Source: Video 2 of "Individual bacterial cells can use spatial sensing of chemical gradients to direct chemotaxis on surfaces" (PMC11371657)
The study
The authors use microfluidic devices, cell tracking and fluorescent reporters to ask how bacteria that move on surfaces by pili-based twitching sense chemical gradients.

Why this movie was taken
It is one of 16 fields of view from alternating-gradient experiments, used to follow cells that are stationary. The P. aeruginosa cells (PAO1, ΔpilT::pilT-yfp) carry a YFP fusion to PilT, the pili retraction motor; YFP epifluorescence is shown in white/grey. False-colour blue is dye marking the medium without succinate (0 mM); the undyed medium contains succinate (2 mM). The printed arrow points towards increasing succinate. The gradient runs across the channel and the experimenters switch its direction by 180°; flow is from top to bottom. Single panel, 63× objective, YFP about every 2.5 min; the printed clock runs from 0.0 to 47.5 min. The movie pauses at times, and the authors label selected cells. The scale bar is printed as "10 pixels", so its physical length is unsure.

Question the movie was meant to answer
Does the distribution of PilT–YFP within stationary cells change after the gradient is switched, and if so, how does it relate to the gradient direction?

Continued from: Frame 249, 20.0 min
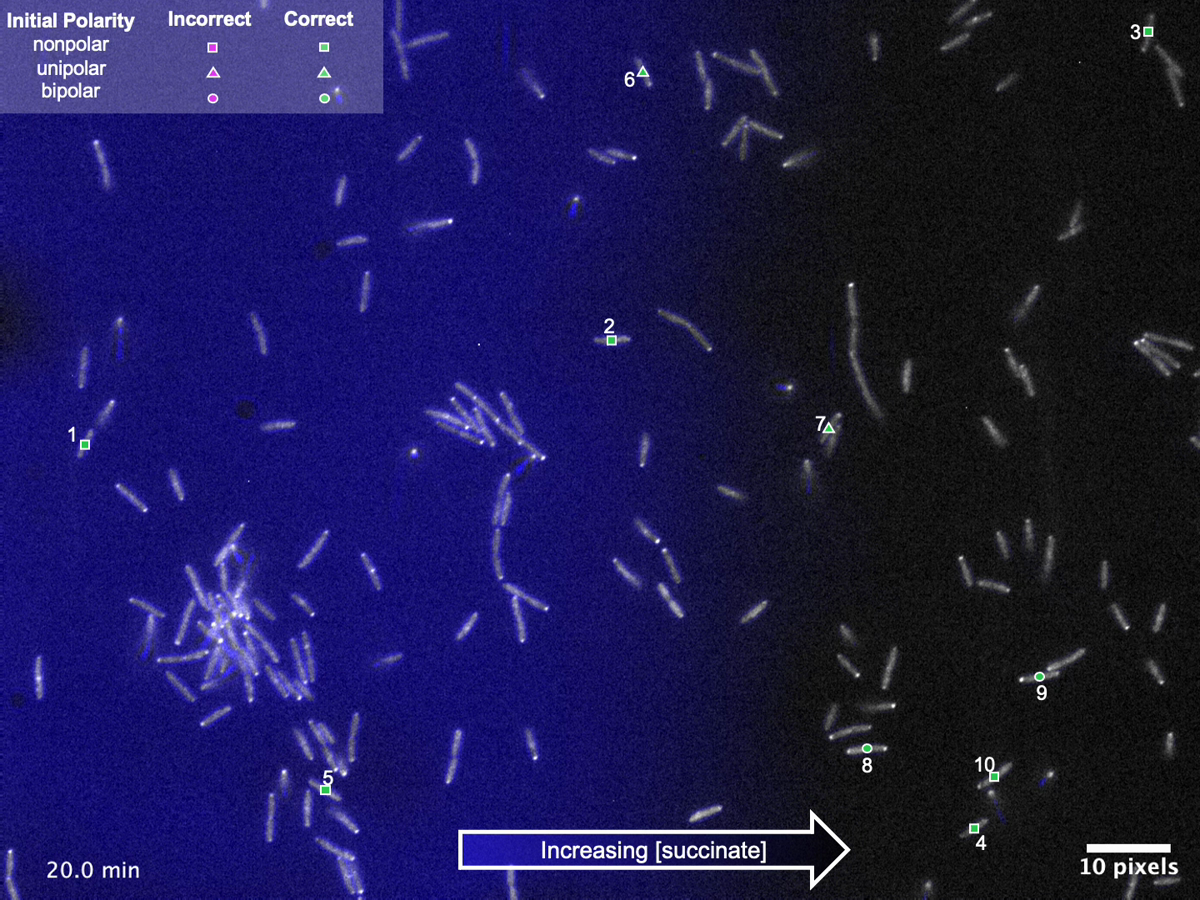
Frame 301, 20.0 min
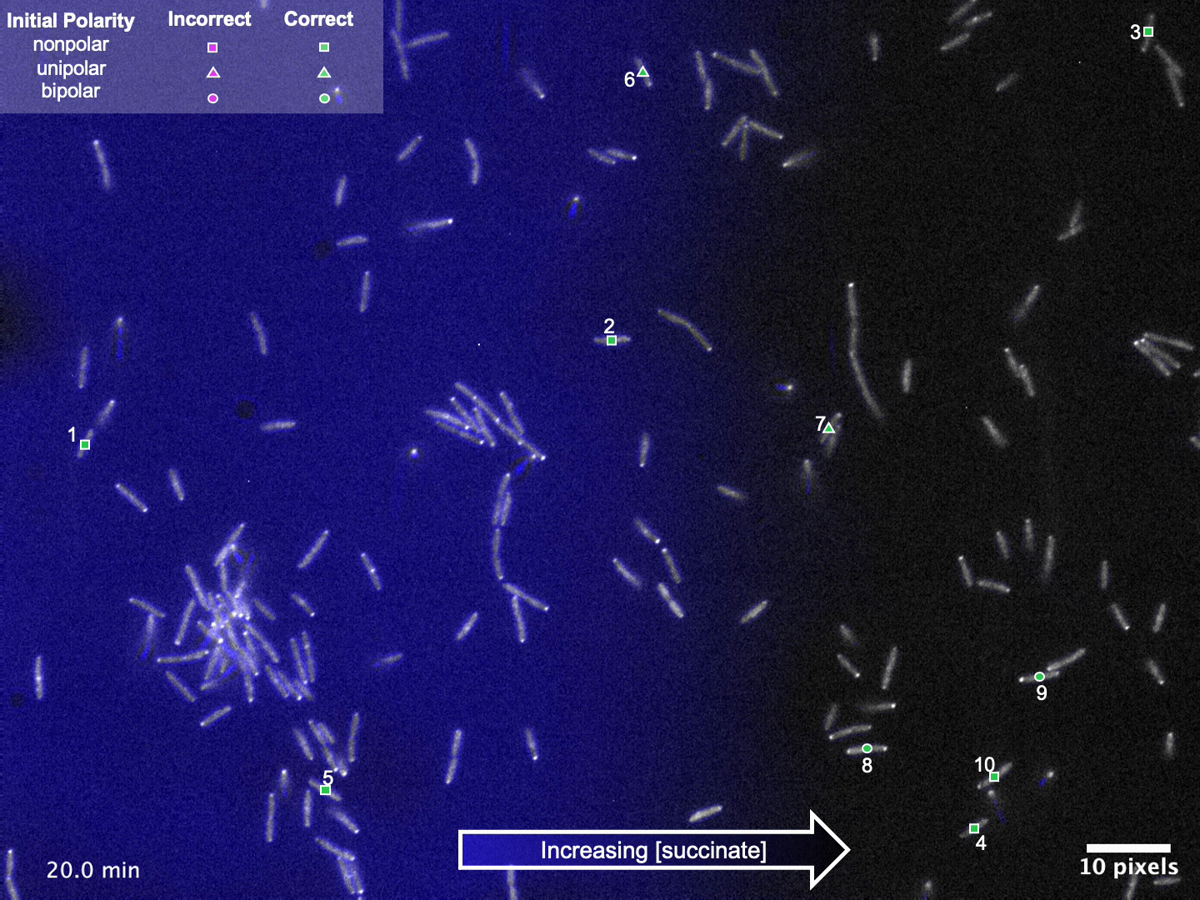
The cells have no time to respond here: the clock holds at 20.0 min and every rod, labelled or not, keeps its position and PilT–YFP pattern. This pause adds no evidence that their motor distribution is stable, and succinate still rises in the original direction.

The held view does show that the ten candidates face unequal sensing problems. Cell 2 lies along the gradient where the dye is fading, so its poles should experience a clear concentration difference. Cells 1 and 5 sit deep in the succinate-poor side, where the dye looks more uniform and the difference is probably smaller, while cells 8 and 9 lie along the gradient on the succinate-rich side. If receptors respond to relative change, as in chemotaxis of other bacteria, the high background there could weaken their signal. Cells 5 and 7 also lie against neighbours, whose foci could be mistaken for theirs.

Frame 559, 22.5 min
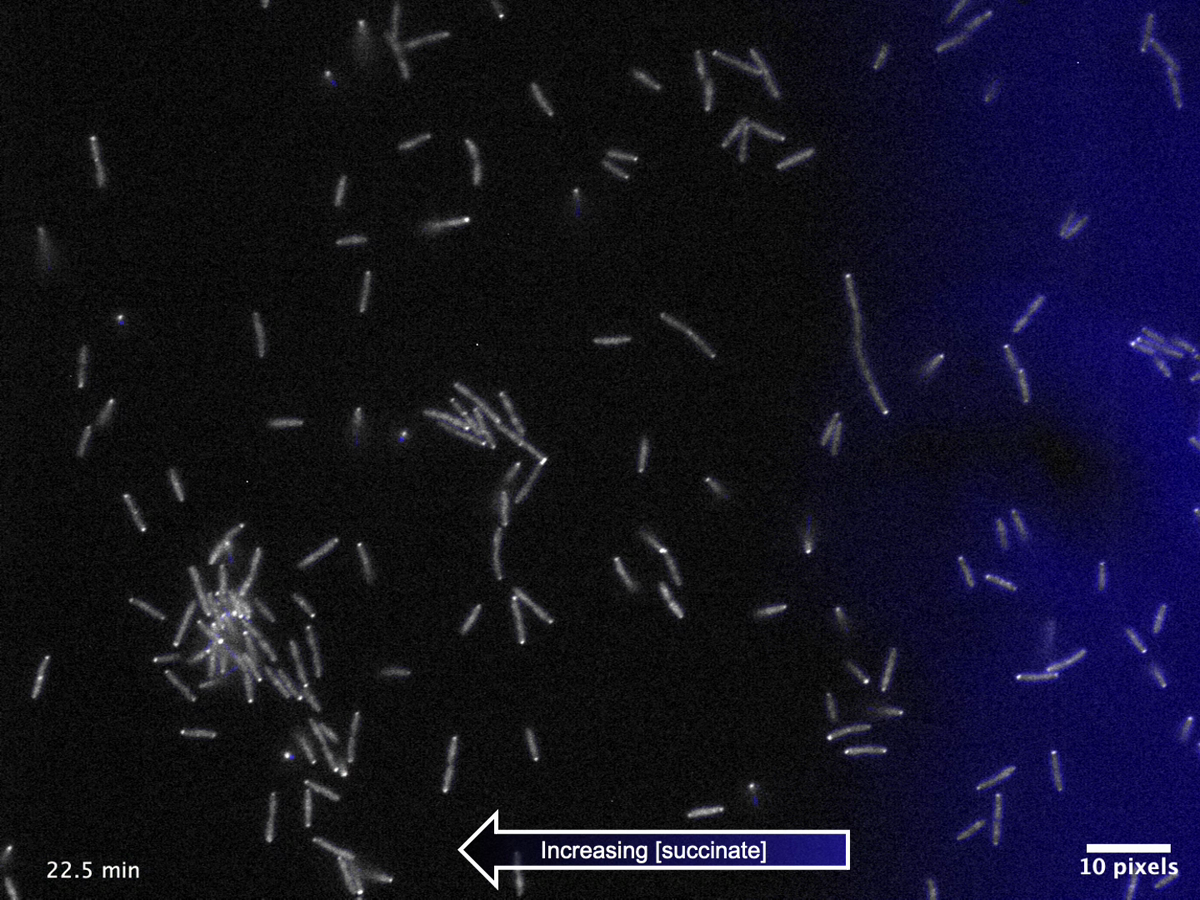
The gradient is now reversed, so every surface cell that held its place has had its succinate-rich and succinate-poor ends swapped. Each side also sees an opposite change over time: the formerly starved cells, including 1 and 5, gain succinate, while those around 9 lose it. A shared shift of motor toward the new up-gradient pole on both sides would therefore favour comparison along the cell body over a response to rising or falling succinate.

PilT–YFP shows no such general shift within these 2.5 min or less. Cell 9 keeps its brighter focus at one end, which has become the up-gradient pole without the motor moving, and cell 2 still lacks a dominant focus. One mid-field rod turns and shifts toward the former high-succinate side, its bright pole now facing down-gradient, suggesting that old polarity can outlast the switch. The long filament shows a sharp focus at its downstream tip, but that end was previously out of focus, so recruitment is uncertain.

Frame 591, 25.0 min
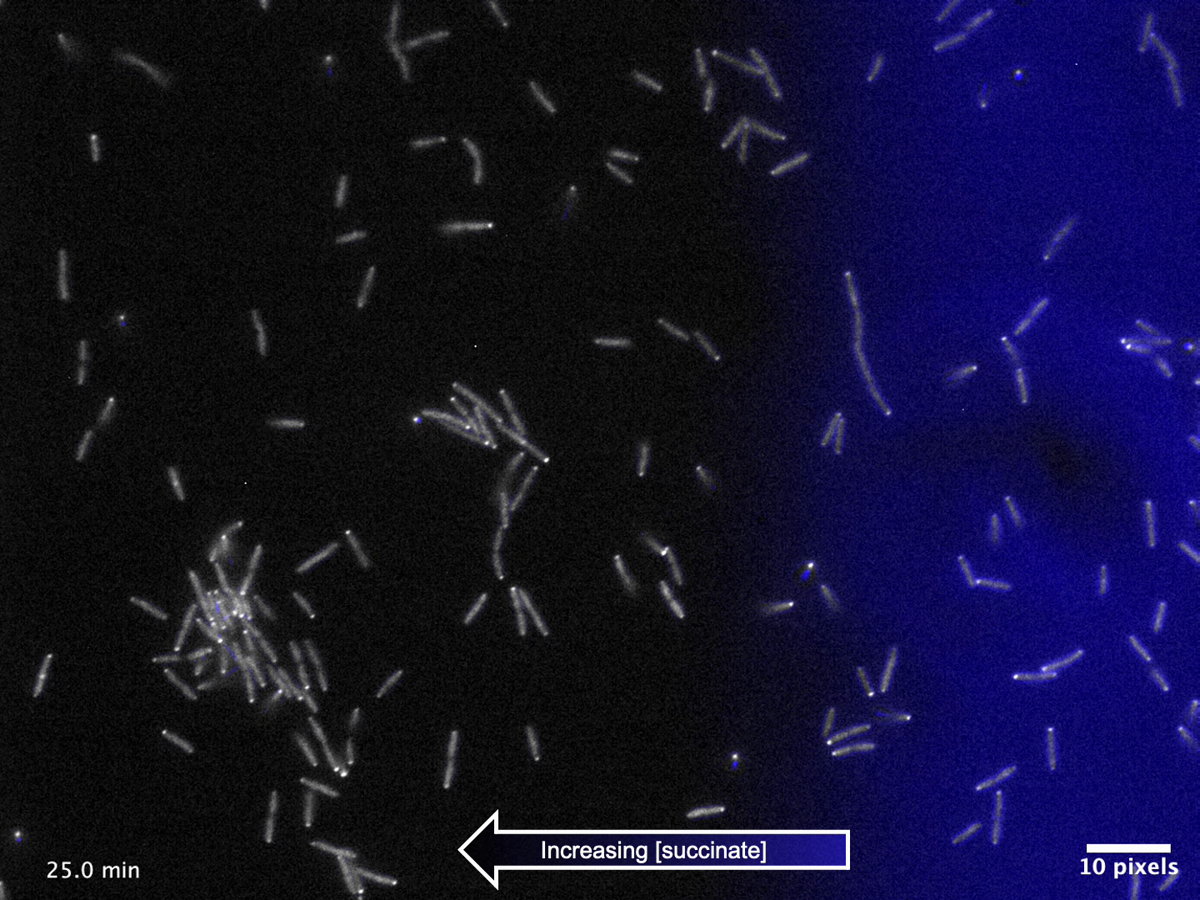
The reversed gradient is still establishing itself: the dyed, succinate-free medium deepens and its edge sharpens, so the cells' lack of response at 22.5 min may partly reflect an incomplete stimulus.

Crawlers now diverge. The mid-field rod that had turned toward the former succinate side advances about another quarter of its length that way, bright PilT–YFP pole first, and is now moving down-gradient. Its old polarity has not been reset. In contrast, cell 8, which began bipolar, creeps about a third of its length up the new gradient until it meets a neighbour. Its leading focus stays bright while the trailing, now down-gradient focus fades by almost a third. This is the first labelled cell to shift toward succinate, and it does so by losing motor signal at the old pole rather than by recruiting it to the new one, though a slight tilt of the trailing end could exaggerate the loss.

The other labelled cells show no clear pole switch yet. The filament's downstream focus looks weaker, which argues against sustained recruitment, though focus or the brighter surrounding dye may contribute. A mid-field rod splits into two daughters, and a joined pair in the dyed region separates further, creating new poles unrelated to the switch.

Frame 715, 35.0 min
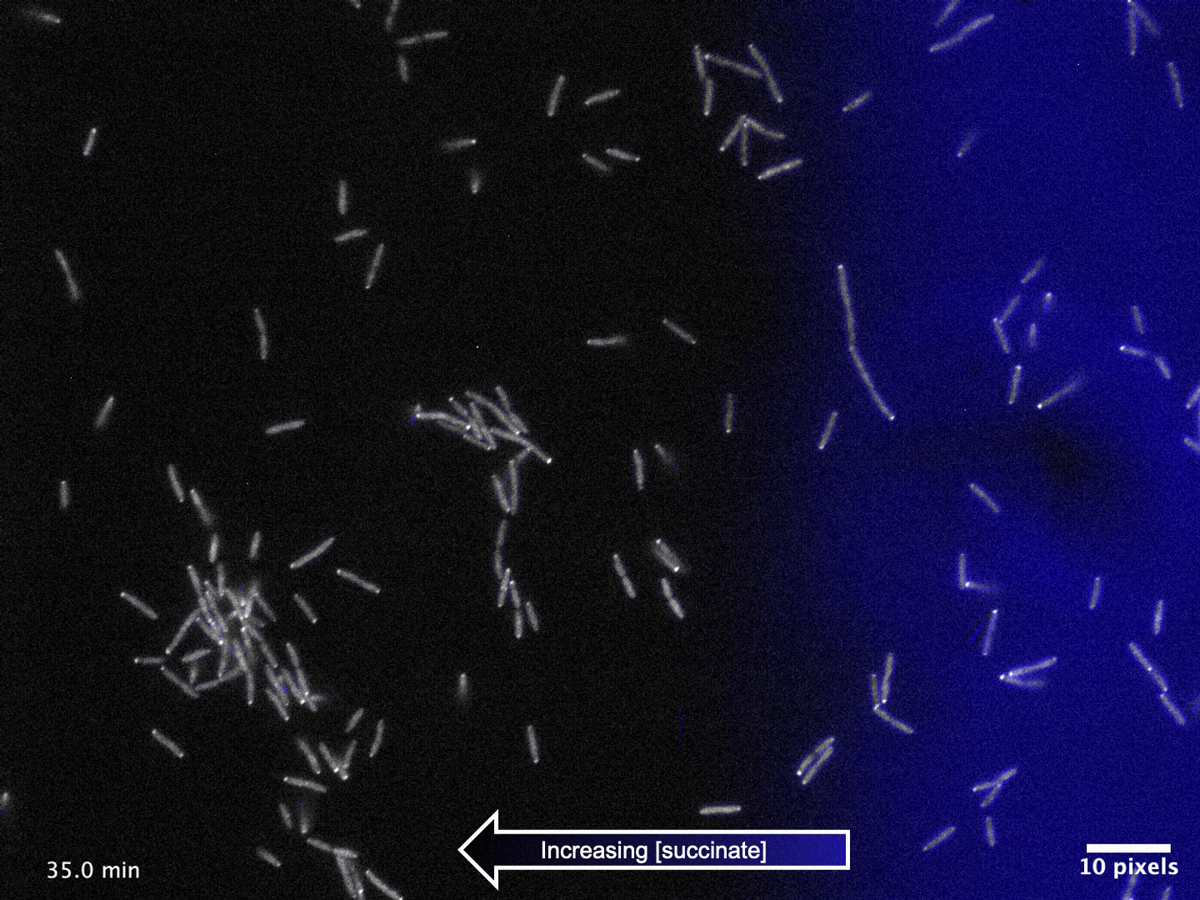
With the reversed gradient now steady, some cells that hold their place shift PilT–YFP to the new up-gradient pole. Cell 2, nonpolar before, gains an up-gradient focus by 27.5 min, about twice as bright as its other pole, and keeps it to 35.0 min; it had hardly moved when the focus appeared, so displacement did not trigger it. Cell 1 gains one at 27.5 to 30.0 min, then is gone by 35.0 min. Cell 7, bright at its opposite pole before, has its brighter focus at the up-gradient, downstream end by 35.0 min. Cells 1 and 2 gained succinate while cell 7 lost it, so the shared direction favours comparison along the body. Cell 6 switches by 27.5 min and then crawls toward succinate behind the new focus. Cells 3, 4, 5 and 10 are less clear, and many unlabelled rods do not change.

Crawlers also head up-gradient. One leaves the dense cluster against the flow, so retraction probably powers it; cell 8 and a parallel neighbour drift up-gradient and downstream, where flow may help; and cell 9's sister slides past it until their bright poles meet. A rod below the small cluster tilts up yet creeps upstream by its bright upper end. The earlier down-gradient crawler is lost.

The filament stays kinked but joined, with a focus at the bend, probably at future poles.

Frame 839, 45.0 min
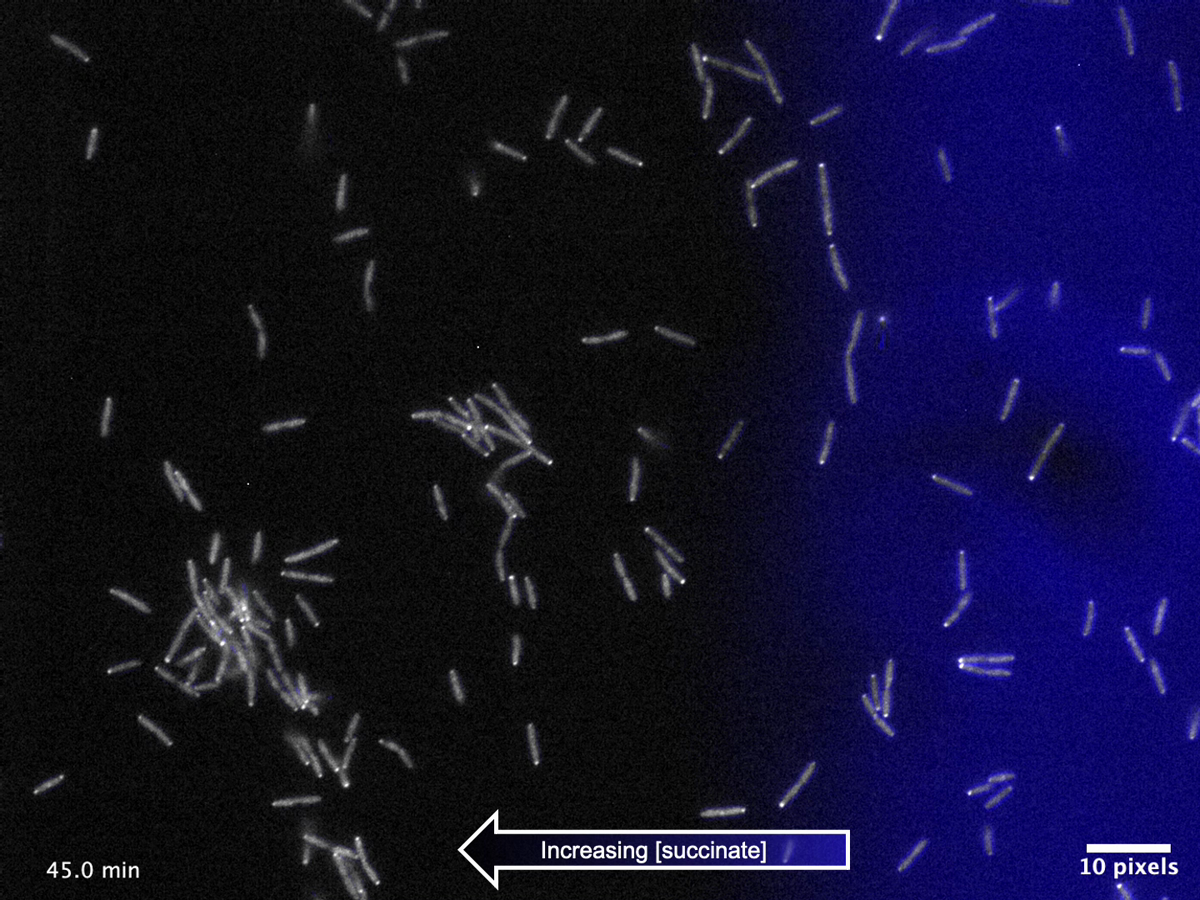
The switched cells hold their new polarity. Cell 7 stays almost in place, edging only slightly downstream, and keeps its bright PilT–YFP focus at the up-gradient end it adopted after the reversal. Cell 2 also keeps a brighter up-gradient pole as it elongates. Foci lasting several frames argue against a chance flicker. Cell 10 divides, its up-gradient daughter keeping a bright outer pole, so pole age and the gradient are hard to separate there.

Several cells in the dyed, succinate-poor region crawl steadily up the reversed gradient, suggesting sustained traction rather than brief slips. The V-shaped pair, cell 9 and its sister, slides nearly a body length toward succinate, its two bright poles in front and drawing level. A lone rod above it covers about its own length with only a modest leading focus, so strong accumulation is not required for movement.

Other motion is less aligned: a rod lying flat beside the dye-poor patch travels more than a length downstream, bright pole first and only slightly up-gradient; drag may assist retraction.

The filament sheds a cell from its upstream end, where a clear gap opens at 42.5 min while the mid-length kink persists. The remaining piece then swings up-gradient and looks shorter, probably having shed or tilted another terminal cell.

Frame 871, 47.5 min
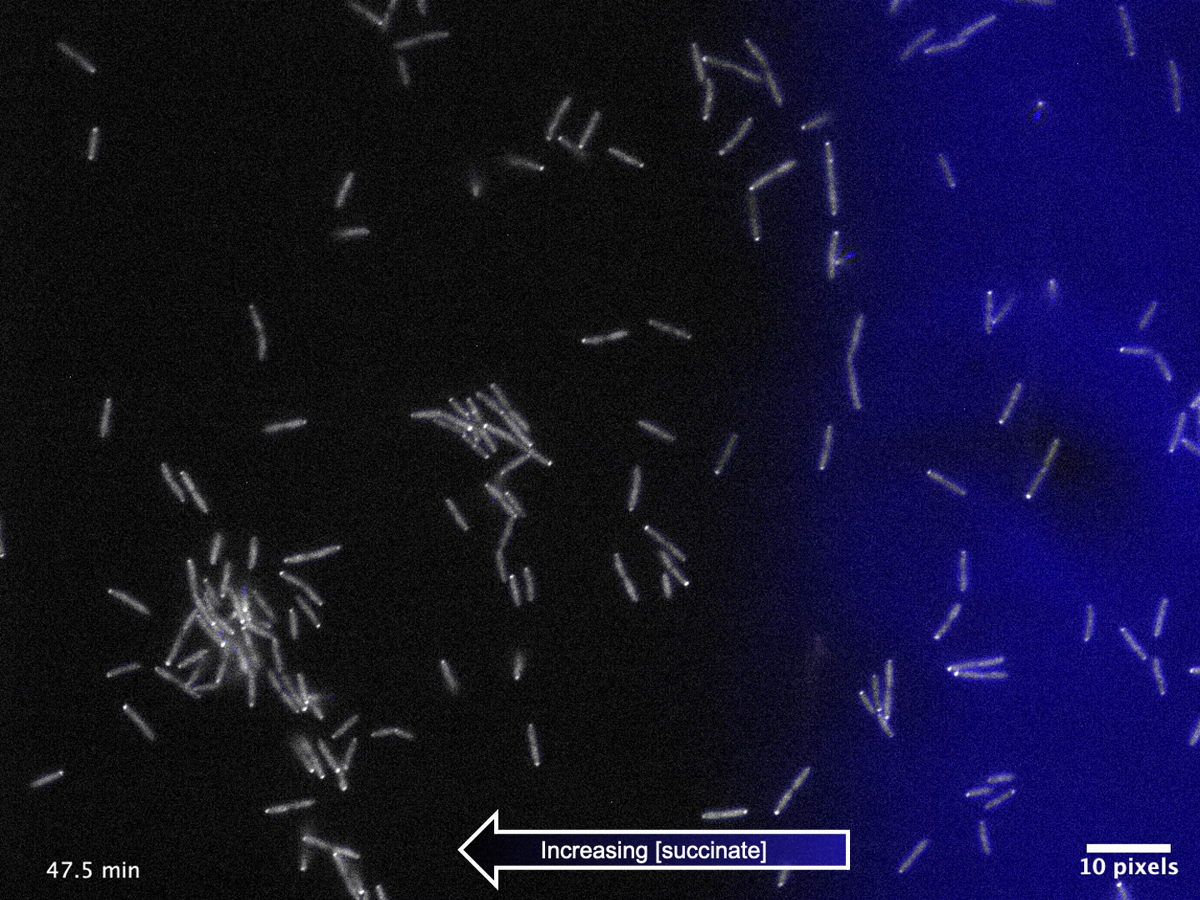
At this last time point, 25 min after the reversed arrow appeared, the repolarized state has lasted in cells that hold their place. Cell 2, followed in nearly the same spot throughout, has its brightest PilT–YFP focus at the up-gradient pole and now narrows at mid-cell, probably before dividing. Among 27 sharp, isolated rods lying roughly along the gradient, 12 are brighter at the up-gradient pole and 8 at the down-gradient one, so the bias is modest and many cells do not share it.

Twitching and anchoring continue. A rod below the dense cluster climbs about half its length toward succinate and against the flow, brighter pole in front, so retraction rather than drag probably pulls it. The V-shaped pair edges farther up-gradient. Others break the pattern: the rod at the dye-poor patch slides downstream again, bright pole first, and one between the clusters moves down-gradient, perhaps helped by flow.

Beside the dense cluster, a rod keeps its up-gradient pole in place while its other end swings downstream, consistent with single-pole anchorage. Two side-by-side rods separate, and several cells vanish, probably by detaching.

This field therefore shows recruitment in a minority of nearly stationary cells; its frequency needs all 16 fields.

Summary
P. aeruginosa twitches by extending type IV pili from a pole and retracting them with PilT, so PilT–YFP shows where the retraction motor gathers. From 0.0 to 20.0 min succinate rose in one direction, while many rods stayed anchored and others crawled, usually with a PilT-rich pole in front. A bent pair displaced downstream by 12.5 min climbed back against the flow by 17.5 min, so retraction probably pulled it. At 20.0 min the authors marked ten cells: six nonpolar, two unipolar and two bipolar. The gradient appeared reversed at 22.5 min and was fully developed by 25.0 min. Polarity did not reset at once: one crawler kept its bright pole leading as it moved down the new gradient. From 27.5 min several labelled cells showed a brighter new up-gradient pole, some while holding their place, and crawlers moved toward succinate, though others went down-gradient or downstream. Growth continued throughout; dividing rods created new poles, and the long filament shed a cell from its upstream end at 42.5 min.

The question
Yes, in a minority of cells. Cell 2 is the clearest case: nonpolar until 25.0 min, it has an up-gradient focus at 27.5 min, about twice as bright as its other pole and formed with almost no movement, and still has it at 47.5 min. Cell 1 gains an up-gradient focus at 27.5 to 30.0 min before it is lost. Cell 7 reverses from its old bright pole by 35.0 min, and cell 6 reverses by 27.5 min, then crawls toward succinate. Cells 8 and 9 instead lose signal at the down-gradient pole, but cell 8 is moving and cell 9's far end tilts. Cells 3, 4, 5 and 10 are uncertain. Cells that gained succinate (1, 2, 6) and one that lost it (7) shift the same way in space, which favours comparison along the cell body over a response to change in time. All ten are marked "correct", fitting a later shift toward the new gradient; in a sister movie a cell marked "incorrect" keeps its down-gradient focus. Among isolated rods lying along the gradient, the mean pole bias also reverses, from the old up-gradient side at 20.0 min to the new one by 30.0 min. The effect is small, comes from one field with changing cells, and is only a weakening, not a reversal, on the side that gained succinate.

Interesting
First, bright poles often meet in V-shapes and fans, both at 0.0 min and in the dyed region at 47.5 min. One V can be traced: its two rods, cell 9 and its sister, came from a rod that split by 12.5 min, and one slid past the other until their bright poles met by 35.0 min. Poles may carry shared adhesion or pili that bind neighbours. The pattern is clear, its cause is not. Lineage tracking and pilus or adhesin mutants would separate these.

Second, old polarity outlasts reversal for about 5 min: the labelled cells keep their pattern at 22.5 min, most still do at 25.0 min, and one crawler moves down-gradient then. Cells may have a polarity memory, or the new stimulus may still have been weak. Confidence is moderate in the delay, low in its cause. Faster imaging with a measured gradient, with and without Pil-Chp signalling, would test it.

Third, pole age may bias polarity independently of succinate. Cells 1 and 9 end up brighter at the outer, older pole left by division, which the gradient also favours. Cell 7 argues against age alone, because its new focus forms at the younger pole. Following sisters in uniform succinate would test this.

